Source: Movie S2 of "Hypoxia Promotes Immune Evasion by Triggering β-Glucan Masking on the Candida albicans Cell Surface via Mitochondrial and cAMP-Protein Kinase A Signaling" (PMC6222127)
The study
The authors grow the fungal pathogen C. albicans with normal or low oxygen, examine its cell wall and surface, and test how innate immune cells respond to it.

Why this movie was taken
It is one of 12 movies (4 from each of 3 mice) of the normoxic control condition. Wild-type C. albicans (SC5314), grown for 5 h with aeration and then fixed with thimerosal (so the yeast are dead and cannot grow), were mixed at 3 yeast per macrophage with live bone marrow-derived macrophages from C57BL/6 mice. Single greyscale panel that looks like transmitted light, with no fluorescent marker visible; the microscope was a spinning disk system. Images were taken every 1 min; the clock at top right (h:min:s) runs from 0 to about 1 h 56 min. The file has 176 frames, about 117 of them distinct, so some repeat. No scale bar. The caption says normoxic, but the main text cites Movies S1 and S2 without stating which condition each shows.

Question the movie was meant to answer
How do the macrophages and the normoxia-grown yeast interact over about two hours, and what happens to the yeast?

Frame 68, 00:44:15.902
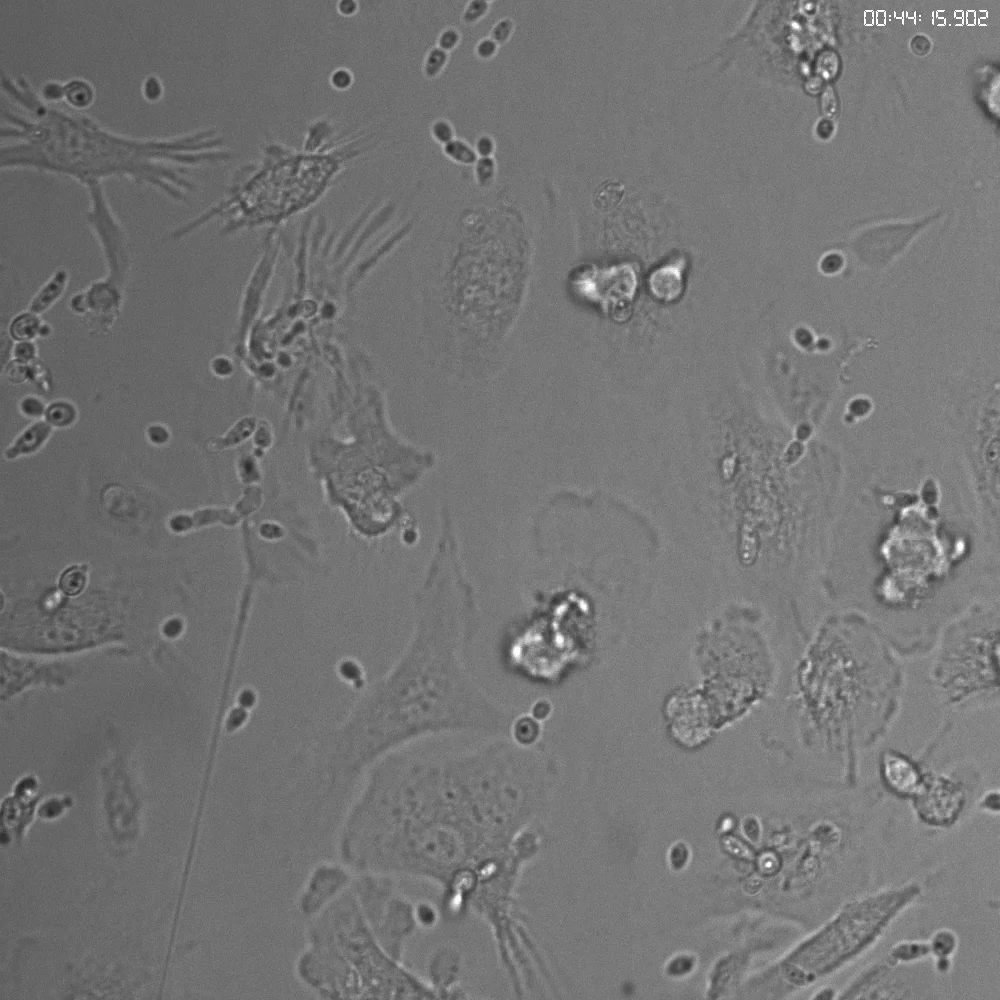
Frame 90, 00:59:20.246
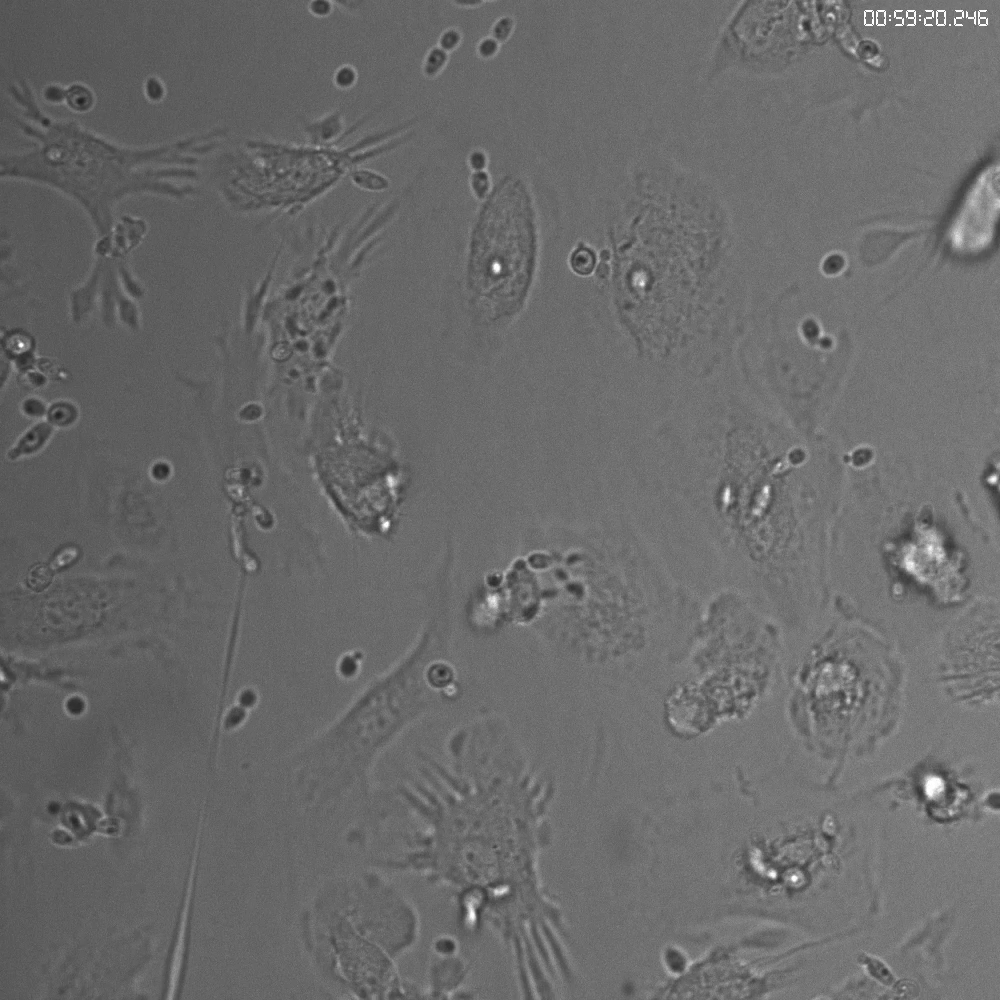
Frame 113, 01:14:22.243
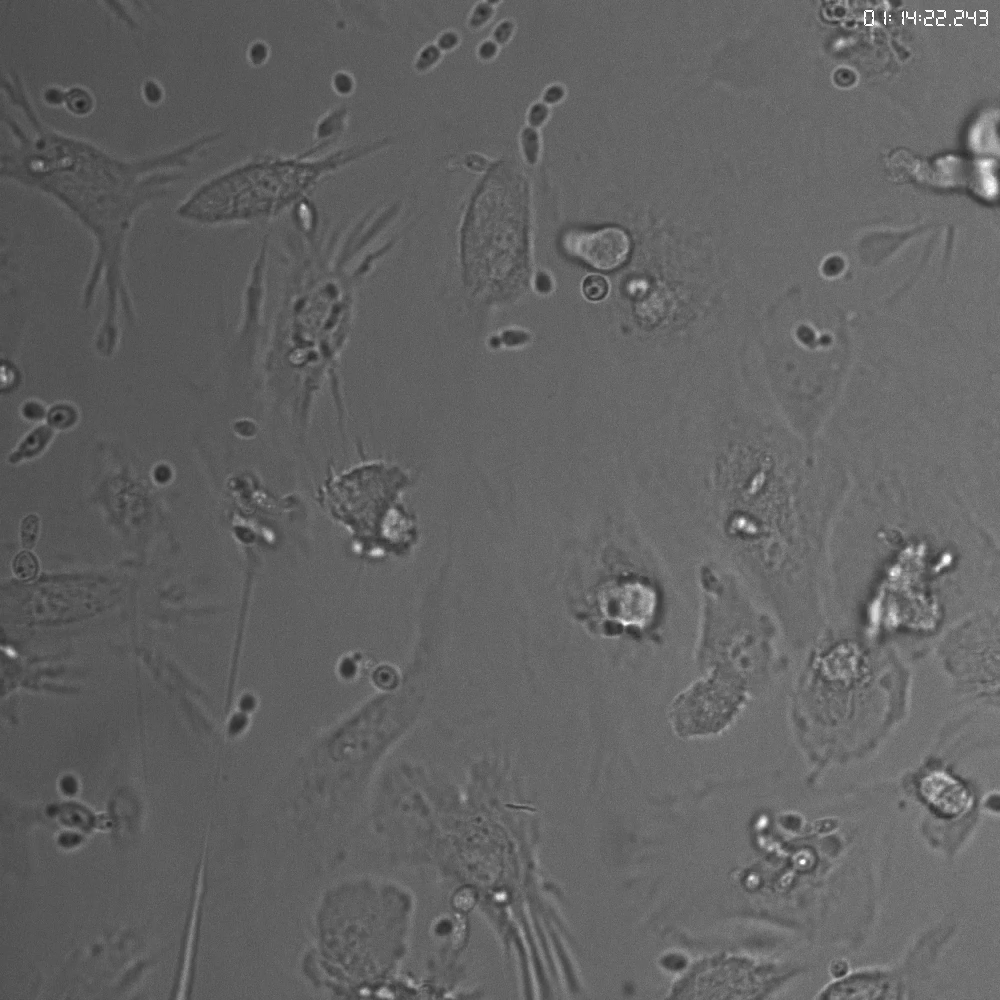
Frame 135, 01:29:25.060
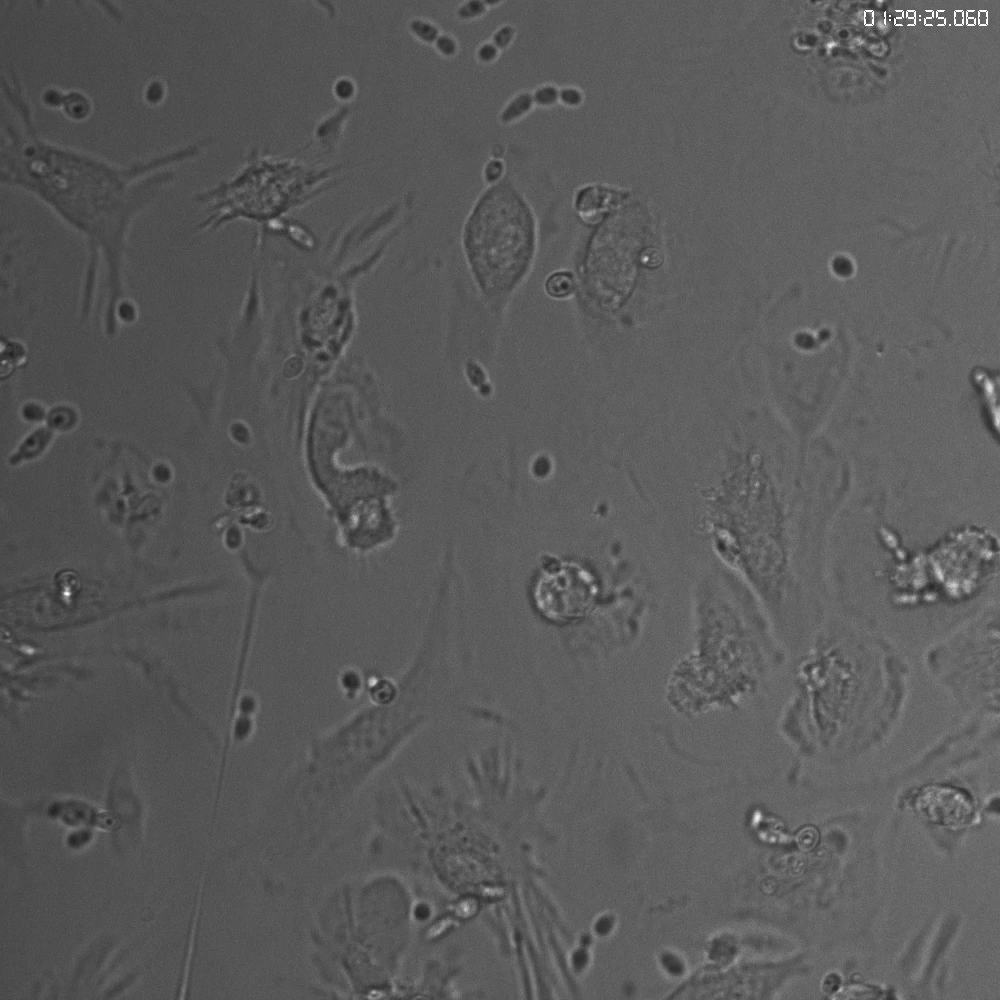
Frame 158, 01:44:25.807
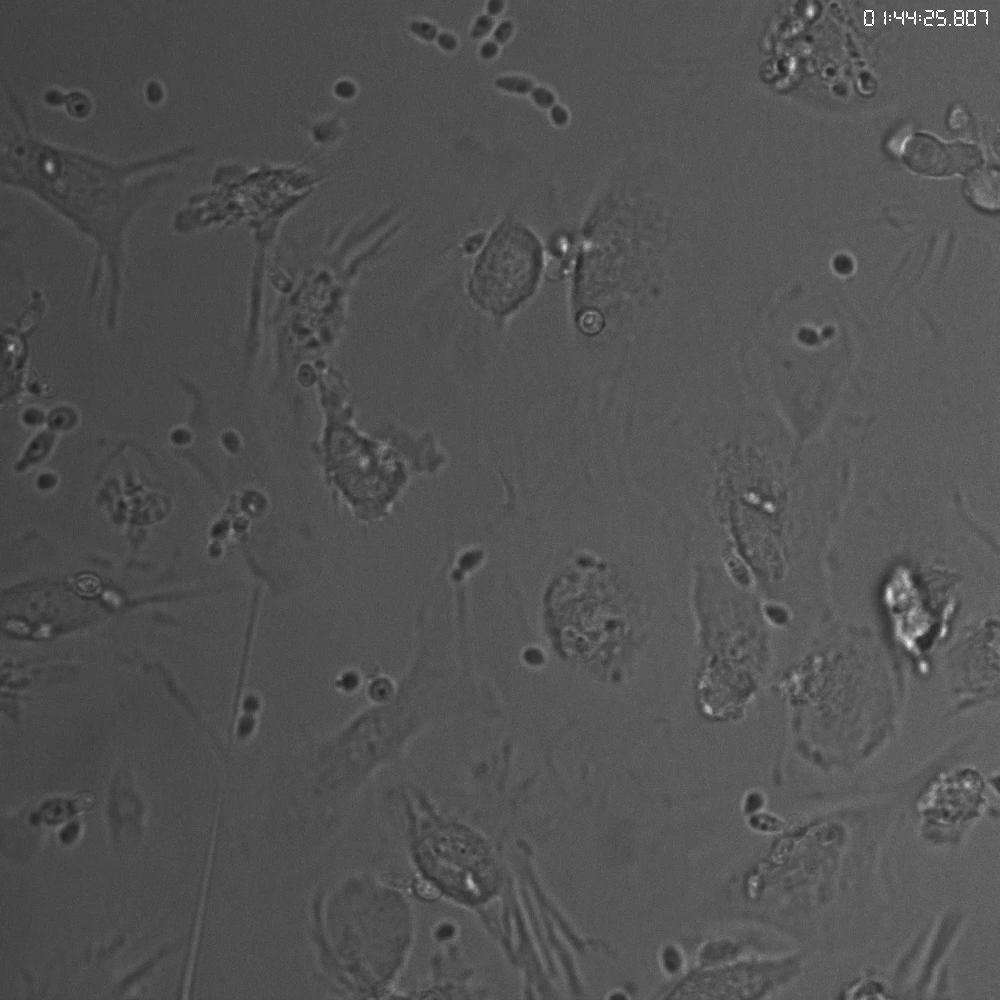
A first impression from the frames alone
One macrophage gives up earlier prey while keeping prey taken later. Two yeast drawn inside the outline around frames 79 to 81 look bright and covered, protrude dark and rimmed by frame 121, look covered again at frame 141, and are back at the margin by frame 151. One separates near frame 156. The mother-bud pair covered later stays bright and inside. Repeated covering and uncovering suggests a cup that never sealed, although expulsion from a closed phagosome would be more unusual and is not excluded. Dead yeast cannot drive their own escape.

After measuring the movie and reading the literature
Macrophage handles dead yeast, then loses one
In one macrophage, dead yeast held at the edge rose over the cell and dropped back several times and one of two came off, but whether they were ever swallowed cannot be told, because the bright look taken to mean "swallowed" also appears in a yeast touching no cell.

Whether these yeast were ever enclosed cannot be tested: the movie has one focal plane and no stain for inside versus outside. What can be judged is the movement and the cue used to call them covered.

The movement is mostly real, in one macrophage with two yeast. They are dark and rimmed at its edge at frame 78, bright over the cell from 80-81 to 116, and dark and outside at 120-123. At least one is bright at 137-144; both seem back at the edge from 147, and one of the two comes away at 155-156. Contact began by about frame 36, with an extra lift and drop of one yeast between 63 and 71. The pair is not followed without a gap: frame 117 yields no blob, and the yeast overlap twice.

The cue does not hold. One yeast touching no cell is bright at frame 9 and dark with a rim at frame 11 as it settles. One settled yeast stays dark throughout, so the focus did not jump; a second reference was lost. In a thin cell, yeast inside the outline look dark, although bright pixels there also increased. Brightness most simply reports height above the glass. It neither proves nor excludes cover.

I therefore favour, at about 80%, yeast bound to the surface or in an unsealed cup, raised and lowered as the cell moved until one detached. In support, a yeast seems to stand on end and lie down while over the cell, and a mother-bud pair plainly outside a cell in S1 flips in the same way, one of three other movies; pixel counts there were uninformative. Against it, about 23 minutes inside the outline would also fit a closed phagosome. Expulsion is about 5%: known cases involve live fungus.

Dropping earlier prey while keeping later prey is not supported. One of two earlier yeast is still attached at the end, and the later pair also toggled before settling over the cell.

The source paper plots uptake only (Fig 9A) and describes no inside/outside stain; that surface yeast might be scored as engulfed is inference. The nearest known result is partial engulfment of a live hypha with membrane retraction. What is left as new is one example with dead yeast, mechanism untested. UV-killed C. albicans were all engulfed within 15 minutes elsewhere, so this handling is slow, but in a different system. A wall stain that cannot enter cells, used during imaging, would settle it.

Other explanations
1) Expulsion of dead yeast from a sealed phagosome, about 5%. For: about 23 min inside the outline. Against: no evidence of sealing, repeated lift/drop, tumbling. PMC3430864 reports C. albicans expulsion at <1%, hypha-forming yeast, cell line only; PMC2920849 states, citing earlier work, that cryptococcal expulsion never occurs with heat-killed yeast or beads. Neither tests thimerosal-killed Candida in primary cells.
2) Identity swap of at least one yeast, about 15%. For: frame 117 gap, two overlaps, stray yeast at 113. Against: two leave and two appear at the same edge; the one that separates at 155-156 comes from the attached pair.
3) Focus jump alone: rejected on 1 reference yeast.
4) Selective choice (gives up earlier prey, keeps later): not supported. 1 cell, 1 of 2 earlier yeast lost, and the later pair also toggled.

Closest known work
PMC3430864 (opened), nearest: non-lytic expulsion of C. albicans from J774.1 cells (<1%), and partial engulfment in which the macrophage membrane retracts from a hypha and the cell survives. Same: incomplete cover, host intact. Differs: live hypha there; dead yeast and primary macrophages here. Left as new: one example of repeated lifting and loss of a dead yeast, with enclosure unproven.
PMC3305454 (opened passages): engulfment after contact averages 6.7 min for wild type (95% within 15 min), 4.2 min for UV-killed (all within 15 min). Differs: cell line, other killing method; here contact is long and unresolved.
PMC2920849 (opened passages): Cryptococcus phagosome emptying, stated never with heat-killed yeast or beads.
PMC9589029 (opened passages): times enclosure and acidification of fungal cargoes; no rejection found with the terms searched.
PMC3022777, PMC2991294: search openings only, leads not tested.

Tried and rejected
Brightness as proof of cover: rejected by 1 cell-free yeast and 1 S1 pair; the thin-cell control is mixed. Focus jump: rejected on 1 reference yeast; the second reference failed. Repeated frames: rejected. Automatic tracking through 111-119 and 147-153: not achieved; sheets were read by eye. Bright/dark pixel counts in S1 and S4 mix many yeast and show no clear flip, so they do not support repetition; the S1 case rests on the images. Searches for aborted phagocytosis or ejection of dead particles gave no direct match.

